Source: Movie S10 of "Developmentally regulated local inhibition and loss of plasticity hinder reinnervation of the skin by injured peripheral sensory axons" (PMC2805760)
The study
The authors cut the skin endings of trigeminal sensory neurons in live zebrafish with a femtosecond laser at different ages, and film what the axons do.

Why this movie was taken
It is probably from the test of whether neighbouring axons influence regrowth. Wildtype cells were transplanted into neurogenin-1 morphant hosts, which lack somatosensory neurons, to leave a single trigeminal neuron; its peripheral axon was cut at 78 hours post-fertilization. White signal is the fluorescent reporter (GFP) in sensory neurons, in confocal projections of the head. The yellow arrow in the first frame probably marks the cut site. The bright round spots are not identified. Single panel; no clock or scale bar is visible in the two frames seen. Axons in the study were generally followed for about 12 h; this movie's frame interval is not given.

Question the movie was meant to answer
With no neighbouring sensory axons, what happens to the cut axon on each side of the cut, and where does any new growth go relative to the skin it formerly covered?

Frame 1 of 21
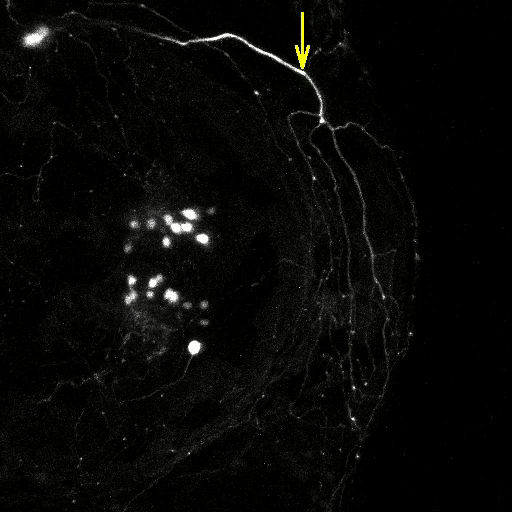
A trigeminal sensory neuron serves the skin of the head. Its cell body sits in a ganglion beside the hindbrain, a central axon carries signals to the brain, and a peripheral axon branches into free endings among epidermal cells that detect touch. In larval zebrafish, neighbouring arbors are known to repel one another and so divide up the skin. Here the neurogenin-1 morphant host should lack such neighbours, so the cut probably tests whether an axon without competitors reclaims its former territory.

The axon still looks intact, or only just cut: the GFP-filled trunk runs unbroken past the marked site, then splits into several long, thin branches curving around the edge of the head. Their fine side branches and scattered varicosities fit a living arbor, without the general fragmentation expected of degeneration. Because the marked site lies just upstream of the main branch point, cutting there would disconnect this whole distal arbor from its cell body.

A finer neurite crosses the trunk upstream of the mark and continues on both sides of it, so it is not a side branch arising there. It may be a sister branch that leaves nearer the ganglion, or the axon of another neuron; either way the cut should spare it. The bright elongated body near the trunk's proximal end may be the soma. Among the unidentified round bodies, one bears a thin process, so it is probably a neuron, and with other faint neurites it suggests that the isolation may not be complete.

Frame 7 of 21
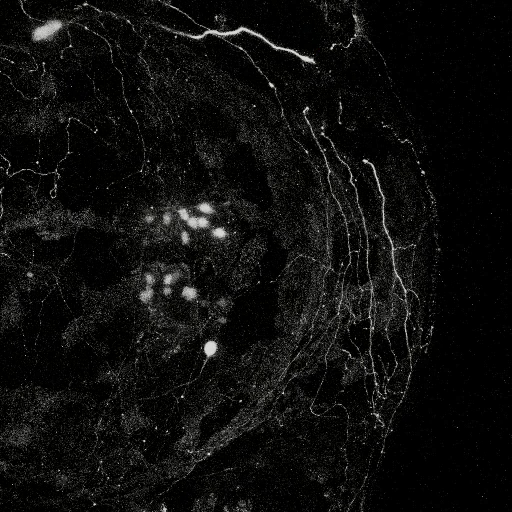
The axon has been severed and its two sides now behave differently. The opening view is one held image from before the cut, so how much time has passed is unknown. The proximal trunk, still joined to the cell body, ends in a blunt, bright tip at the marked site, so it has died back little and has no obvious growth cone or new branch. The finer neurite that crosses the trunk upstream remains continuous, as expected if the cut spared it.

Beyond the cut, the short distal trunk and its branch point are gone apart from small remnants, leaving the daughter branches detached from one another, several with rounded ends. Direct laser damage is the likelier cause, because acute dieback has been reported absent in severed zebrafish trigeminal axons (PMC3780720), though early fragmentation could add to it. Most detached branches remain continuous, while the outermost looks beaded and broken, perhaps the first to fragment. A faint neurite along the head margin also ends in a knob close to the cut, so it may be another severed branch. In other axons, severed segments persist through a lag before abrupt Wallerian degeneration, thought to follow loss of the NAD-producing enzyme NMNAT2; most of this arbor is probably still in that lag.

Background tissue is also brighter, so the clearer faint neurites need not be new growth.

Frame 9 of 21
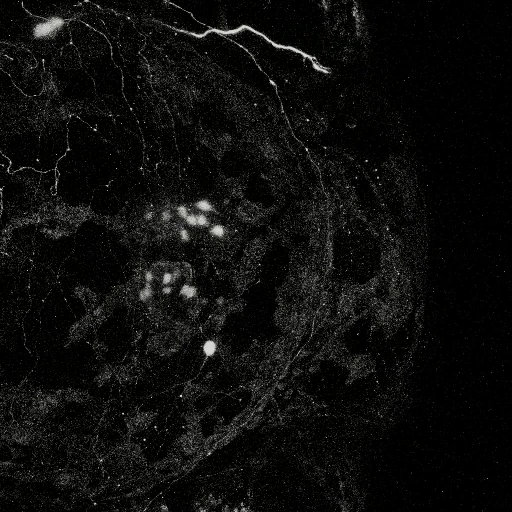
The severed arbor has passed abruptly from lag into execution. The detached branches, thick and thin alike, broke into rows of separate beads along their whole length almost together, and most of those beads have since disappeared. The faint neurite at the head margin, which had ended in a knob beside the cut, faded over the same interval, so it was probably a severed branch too. Such synchrony fits Wallerian degeneration, probably NAD collapse followed by calcium entry and calpain cutting the cytoskeleton, rather than dieback creeping from the cut. The rapid loss of signal implies clearance. In larval zebrafish, both layers of the epidermis engulf sensory axon debris (PMC8200473), but the phagocytes are not identified here, and GFP quenching in acidic phagosomes could contribute.

The finer neurite that crosses the trunk stays continuous through the same region, so it is still joined to a living soma, whether this neuron's or another's. Destruction is confined to axon cut off from its cell body, not spread to everything near the injury.

Meanwhile, the proximal stump has begun to grow: its blunt tip became small and forked, then extended slightly beyond its earlier end, toward the vacated skin, with a tiny spur budding just behind it. This extension is still too short to show whether it will reclaim that territory.

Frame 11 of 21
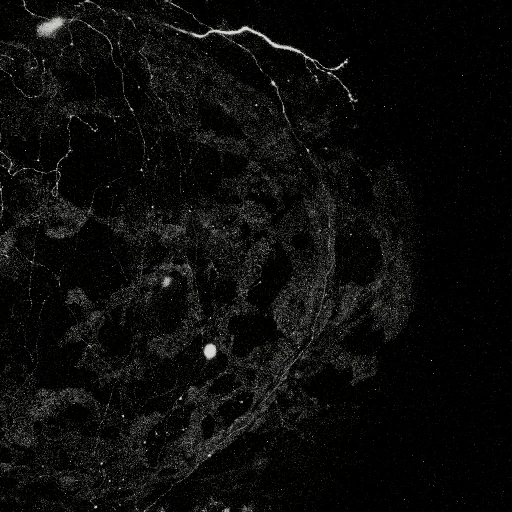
The proximal stump has moved from a tentative extension to active, branched regrowth. Its forked end became two slender sprouts: the longer bends into the vacated skin, while the other curves away toward the head margin. The spur just behind them has become a shorter third sprout. Most of the lengthening came early in the interval, then slowed. The once-thick end thinned as the sprouts formed, so accumulated membrane and cytoskeleton were probably redistributed into them. Their small swollen or forked tips fit growth cones, probably driven by actin at the front and microtubules behind.

The residual beads beyond the cut have nearly disappeared, consistent with continuing clearance, so regrowth now enters skin largely free of its old axon. Entry into that skin suggests that the territory is not wholly barred to this axon, but with these few short branches, reinnervation remains far from complete. The neurite crossing the trunk persists unchanged.

Most of the round bodies dimmed and then vanished together late on, probably through a shift in imaged depth rather than cell death.

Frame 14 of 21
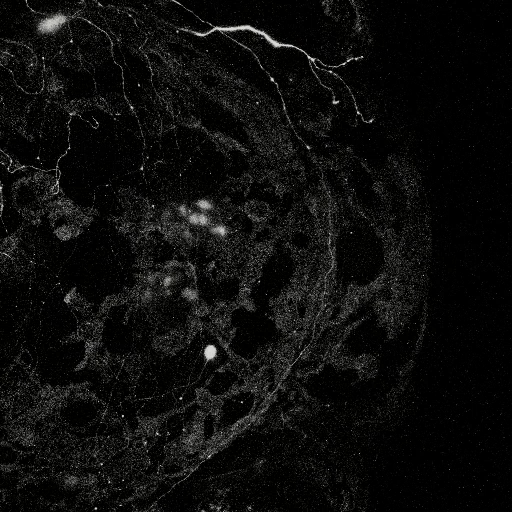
The regenerating axon is now extending three branches at once, so regrowth is becoming a small new arbor. The third sprout, a short stub before, has roughly doubled its reach, gaining by similar steps through the interval. It runs inside the longer sprout, between it and the neurite that crosses the trunk, and both push deeper into the vacated skin until, at the end, the longer one's tip bends outward. The sprout toward the head margin gained less. Small swollen or hooked tips persist on the two inward sprouts, consistent with active growth cones.

The thinned part of the trunk has spread back toward the soma, with the last stretch before the sprouts falling to about half its earlier width. This strengthens the idea that stored membrane and cytoskeleton are feeding the sprouts, though new supply by axonal transport probably contributes too.

The first stretches of the outer and longer sprouts lie close side by side before they diverge, so their spacing is no evidence of self-repulsion. No labelled axon is seen blocking the tips, although the crossing neurite would be a neighbour if it belongs to another neuron; yet most of the former territory remains empty.

The round bodies came back, vanished and partly returned together, supporting a depth shift over cell death.

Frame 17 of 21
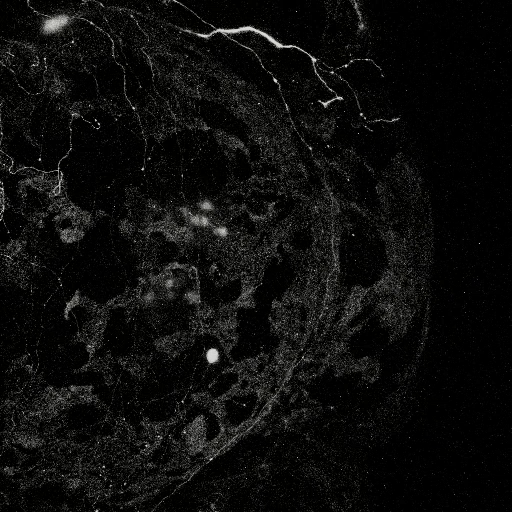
The regenerating arbor is still growing, but its sprouts are now steering rather than advancing straight into the vacated skin. The longest sprout carried on with its turn toward the head margin, advancing most early in the interval and then creeping outward, while a short, faint spur emerged near the bend. Such forking fits a growth cone choosing a direction. The outer sprout lengthened later and curved back toward the former territory. The middle sprout's tip looped, then ran sharply back toward the neurite that crosses the trunk without reaching it.

These turns occur with no labelled axon in contact, so they probably reflect local skin cues or exploratory growth, though an unlabelled axon cannot be excluded. The middle sprout's course toward the crossing neurite gives little support to repulsion at this distance, whether that neurite is a sister branch or a neighbour.

The middle sprout has thickened while the other two shafts are thinner, suggesting an uneven supply of membrane and cytoskeleton among branches. Coverage remains sparse, and most of the distal territory is still empty.

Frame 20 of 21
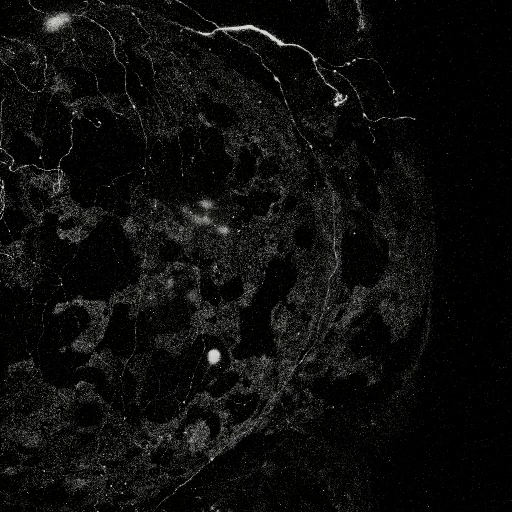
The regenerating axon is now sorting its branches: two sprouts kept extending while the middle one stalls. The middle sprout's arm, which had turned toward the neurite crossing the trunk, curled up and drew in until only a bright, compact knot remained on an intact shaft. Its membrane and cytoskeleton probably looped back on themselves as the growth cone lost its grip, perhaps through actomyosin contraction. Because the arm withdrew before any visible contact, short-range repulsion is possible again, from a sister branch or from a neighbouring axon, but poor adhesion or simple pausing would look the same.

The longest sprout advances steadily outward, and the spur at its bend has also lengthened into the vacated skin, so that fork was not a final choice of one arm. The outer sprout continued its curve back toward the former territory, then paused at the end.

A long neurite deeper in the head became clearer, but its lower part appeared first, which suggests a change in visibility rather than growth. Unlabelled competitors aside, the axon still covers only the proximal edge of its old territory.

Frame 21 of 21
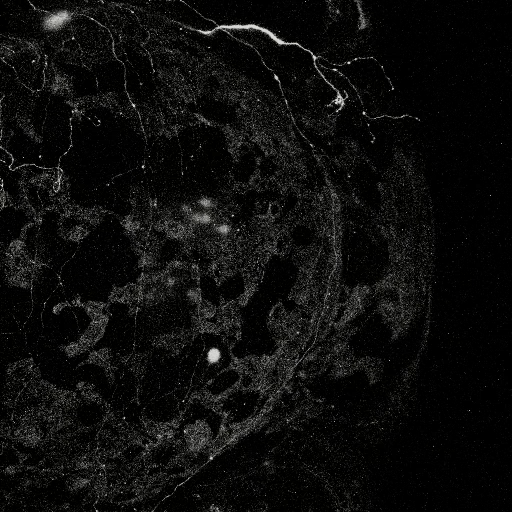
The middle sprout has resumed exploring: its compact knot has opened into several short processes, one of which reaches toward the neurite crossing the trunk without touching it. The earlier stall was therefore a pause rather than the start of branch loss. Membrane and cytoskeleton gathered in the knot were probably still usable, with renewed actin protrusion pushing them out. This second approach also weakens the case for repulsion at that distance, whichever neuron owns the crossing neurite.

The other sprouts changed little. The longest edged slightly farther toward the head margin, while its inward spur and the outer sprout gained no clear length. Deeper neurites appeared along whole stretches at once, so visibility probably changed rather than growth.

By the end, the severed arbor is gone and the living axon has rebuilt several short branches, but only at the proximal edge of its old territory. Few, if any, labelled neighbours stood in the way, yet reclamation was not rapid; whether the skin resists entry or growth simply needs longer remains unresolved.

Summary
A trigeminal neuron sustains its skin endings by transport from its soma, so cutting the peripheral axon divides it into doomed and viable parts. Times are frame numbers; the interval is not given, and frames 1 to 6 are one held image from before the cut, so the delay before frame 7 is unknown. In frame 1 the trunk runs unbroken into its distal arbor. By frame 7 it is severed: the stump is blunt, and most detached branches persist. In frame 8 those branches fragment almost together, and by frame 9 they have largely cleared, as in Wallerian degeneration, probably with phagocytosis by skin cells. A fine neurite that crosses the trunk upstream of the cut survives; it may be a sister branch or another neuron's axon.

The stump has begun extending by frame 9, carries three sprouts by frame 10, and lengthens them through frame 14 while its thick end thins, probably as stored membrane and cytoskeleton move forward. By frame 17 the sprouts turn and fork. The middle one curls into a knot by frame 20, then reopens in frame 21. The axon ends with a small proximal arbor.

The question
The movie answers this partly. On the distal side, the axon persists briefly, then fragments and disappears (frames 7 to 11). On the proximal side, the axon survives and regrows from near its cut end (frames 9 to 21). Its sprouts enter only the proximal edge of the former territory; the longest mainly turns toward the head margin, the middle one stalls, and most of the old field stays empty. Scarcity of labelled neighbours was therefore not enough for reclamation during filming. In another study, Rohon-Beard touch neurons precisely cut in the fin at 78 hours also became active yet avoided denervated skin (PMC3101194), so resistance of the skin is plausible, but this movie cannot separate it from lack of time. The single case has no control with neighbours, and the crossing neurite and other labelled neurites make complete isolation uncertain.

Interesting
1. Two sprouts change course close to old branch points. The middle one runs beside the lost trunk, not along it, but its tip stalls near the main branch point, and the longest bends near the base of the lost outermost branch (frames 14 to 21). Local cues left at these sites may halt or turn growth cones. Low confidence, because the tissue drifted and both sites lie where the axon was lost first. Test: label skin cells and basement membrane, register the pre-cut arbor, and repeat in many fish.

2. The stump's first visible growth coincides with fragmentation and clearance of the severed arbor (frames 7 to 9). Debris loss may permit growth, or both may follow the same delay. The timing is secure to within a frame; causation is a guess. In trigeminal neurons elsewhere, regrowth is reported to start on schedule even when WldS delays degeneration (PMC3780720), which favours a shared delay. Test: in isolated WldS neurons, ask whether lingering fragments change where the sprouts go rather than when they start.

3. The crossing neurite sends no visible collateral into the adjacent vacated skin (frames 9 to 21). If it is a sister branch, injury may activate growth only at the cut tip; if it is another neuron's axon, it matches the report that undamaged neighbours do not sprout into newly denervated skin (PMC3101194). Moderate confidence, because faint twigs could be missed. Test: label neurons individually to trace its soma, then cut it separately to see whether it can sprout.

